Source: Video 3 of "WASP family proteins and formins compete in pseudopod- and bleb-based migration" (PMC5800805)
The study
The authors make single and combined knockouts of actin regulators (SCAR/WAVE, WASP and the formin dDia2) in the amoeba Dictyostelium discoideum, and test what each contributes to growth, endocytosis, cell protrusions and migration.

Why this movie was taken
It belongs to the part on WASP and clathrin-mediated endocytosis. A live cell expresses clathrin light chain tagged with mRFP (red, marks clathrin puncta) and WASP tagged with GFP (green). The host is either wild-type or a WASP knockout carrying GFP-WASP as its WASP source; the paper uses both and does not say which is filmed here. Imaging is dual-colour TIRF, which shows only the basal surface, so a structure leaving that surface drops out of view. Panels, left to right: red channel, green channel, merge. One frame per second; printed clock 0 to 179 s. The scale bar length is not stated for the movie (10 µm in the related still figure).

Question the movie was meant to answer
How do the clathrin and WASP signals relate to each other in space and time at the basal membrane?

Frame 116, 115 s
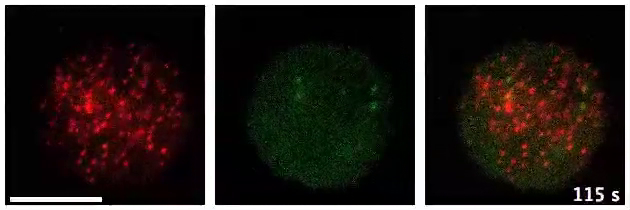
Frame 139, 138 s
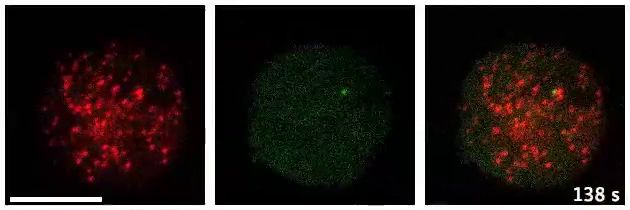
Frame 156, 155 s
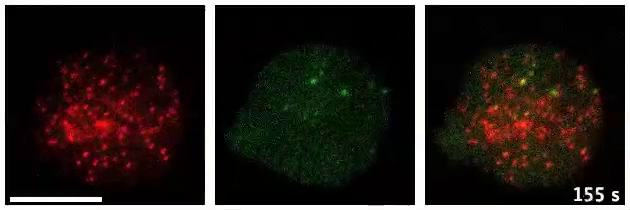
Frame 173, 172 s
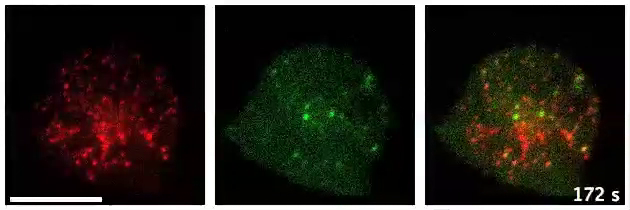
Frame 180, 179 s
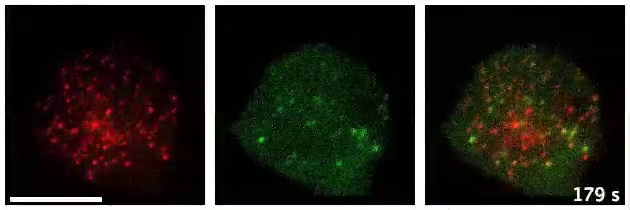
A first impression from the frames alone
The late burst of WASP recruitment may sweep across an almost stationary field of clathrin coats. Frames show: the brightest GFP-WASP focus at 153-159 s lies on the side away from the newest lobes. By 163 s a tight group of foci appears together under the cell body. At 168-173 s bright foci occupy that central band, and by 179 s the strongest are nearer the lobe-side margins. Clathrin puncta were mostly present beforehand and hold position, so the order in which pits fire would move rather than the pits. Established: excitable cortical waves occur in Dictyostelium, and in some mammalian cells endocytic pits have been linked to cortical waves. Inference: a travelling cortical signal (Cdc42/Rac, PI(4,5)P2 or an F-BAR protein) may release assembled coats in sequence. The notes treated this as a rise in number and did not describe an ordered path. Against it: some edge foci on the starting side also flare at 168-173 s, and only one sweep is visible.

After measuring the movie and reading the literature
WASP burst on waiting pits; wave not shown
In one amoeba, WASP lit up on about 30 clathrin pits within 30 seconds as lobes regrew after a quiet spell in which pits lingered; the bright spots drifted toward the lobes, but the timing of different regions overlaps too much for this single event to show a travelling wave.

What could not be tested comes first: this is one cell and one burst, cut off by the end of the file, with no reporter of an upstream signal and no other movie of these labels. A travelling signal therefore cannot be established here.

A pit in this amoeba gathers clathrin for tens of seconds, then a short WASP burst accompanies its departure (source text). The claim is that, at the end of the movie, these bursts pass across the cell in order.

The burst is real. Only 4 clear foci started in the 50 s before it, then 30 in 30 s; planted test spots were found at least as well in the quiet spell. Clathrin stayed plentiful and seemed to linger: 80% of puncta were still followed after 24 s in the late lull, 54% early in the movie (188/236 and 137/256, overlapping samples; a still cell is also easier to track). The late foci lit up on clathrin present for 20-40 s, which then fell. Coats that could be followed hardly moved, but only 29 of 66 were followed to the end.

The drift is also there. Most focus brightness lay in the top band at 158 s, the middle at 164 s, the bottom at 178 s. Onset correlates with position for 30 foci (rho 0.53; planar p=0.006) and against clathrin-site and grouped nulls (p=0.005, 0.021). But planar p ranges from 0.006 to 0.25 with the brightness cut-off and is 0.12-0.29 for fixed onset thresholds, and 18% of whole-movie shuffles hold an equally ordered window. Top and middle overlap (medians 166 and 168 s); mainly, six lobe-side foci are late (169-177 s). Neighbours are not synchronous. A clean wave of moderate speed would have been detected.

I favour resumed WASP recruitment on lingering coats as lobes regrow, with the lobe side late. The cause is inferred. A Rac/Cdc42 route is disfavoured, since WASP reaches pits without its CRIB motif and under a Rac inhibitor; lipid, F-BAR, tension or actin-territory signals remain open.

The source paper reports the single-pit sequence, not cell-wide timing. The nearest precedent is a burst of clathrin-linked patches after latrunculin, when arrested pits are released; actin waves also divide the basal membrane into territories. What may be new is the spontaneous lull and burst, not the sweep.

Deciding test: several cells filmed for many minutes with WASP, clathrin and an actin, PIP3 or PI(4,5)P2 reporter, asking whether a moving boundary precedes pit onsets in repeated bursts.

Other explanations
1. A travelling cortical signal releases coats in sequence (about 17%). For: hand-over and rho 0.53; a broad GFP haze enlarges over the same period. Against: overlapping onsets, threshold dependence, no neighbour synchrony, 18% look-elsewhere rate, no significant diffuse-GFP lead around foci relative to red-punctum controls. The test it needs, a moving upstream signal in several bursts, cannot be run. The Rac/Cdc42 version is further weakened: WASP without a working CRIB motif, and WASP under a Rac inhibitor, still reach clathrin pits. PI(4,5)P2, F-BAR, tension or PIP3-territory versions are untested.
2. Chance order, picked by eye, in one burst (about 12%; concerns the order, not the burst). For: checks. Against: clathrin-site null p=0.005 at the main threshold.
3. Optical, display or codec effect as main cause (about 3%). For: median green rises 27 to 39; key frames exist. Against: footprint near constant (17,600-19,200 px), red does not rise, planted spots are as detectable in the lull as in the burst, foci lie on clathrin that then falls.

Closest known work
Nearest for the burst: PMC2851664 (opened): in Dictyostelium recovering from latrunculin, clathrin-linked actin patches burst because pits had been arrested; patches persist when PI3-kinase inhibition abolishes actin waves. New here: a lull and burst seen without that drug, with WASP, in one cell.
PMC6926487 (opened): same group and probes; WASP arrives briefly on pre-existing pits, in the rear half of polarised cells, independently of small GTPases. Passages read report no collective order in time.
PMC3199247 (opened): actin waves divide the basal membrane and most patches outside them are clathrin-linked, so a moving boundary could pattern firing. Differs: latrunculin recovery, no WASP timing.
PMC9532848 (opened): raised tension gives giant, slower coats in other cells.
Mast-cell cortical waves linked to clathrin and FBP17 are recalled from memory only; searches did not return them.

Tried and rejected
Sharp front: neighbour synchrony and fixed-threshold onsets gave no good support. Diffuse GFP leading the foci: no significant lead. Footprint growth: half-signal area was unstable, near-background footprint almost constant. Key frames: excluded onsets, trend kept. Loss of detection in the lull: planted spots found as well as in the burst. Speed from regressing onset on position (5-13 px/s for most cuts) rejected: biased by scatter, uncertain bar and frame interval. Drift at 0-60 s is not an independent repeat.

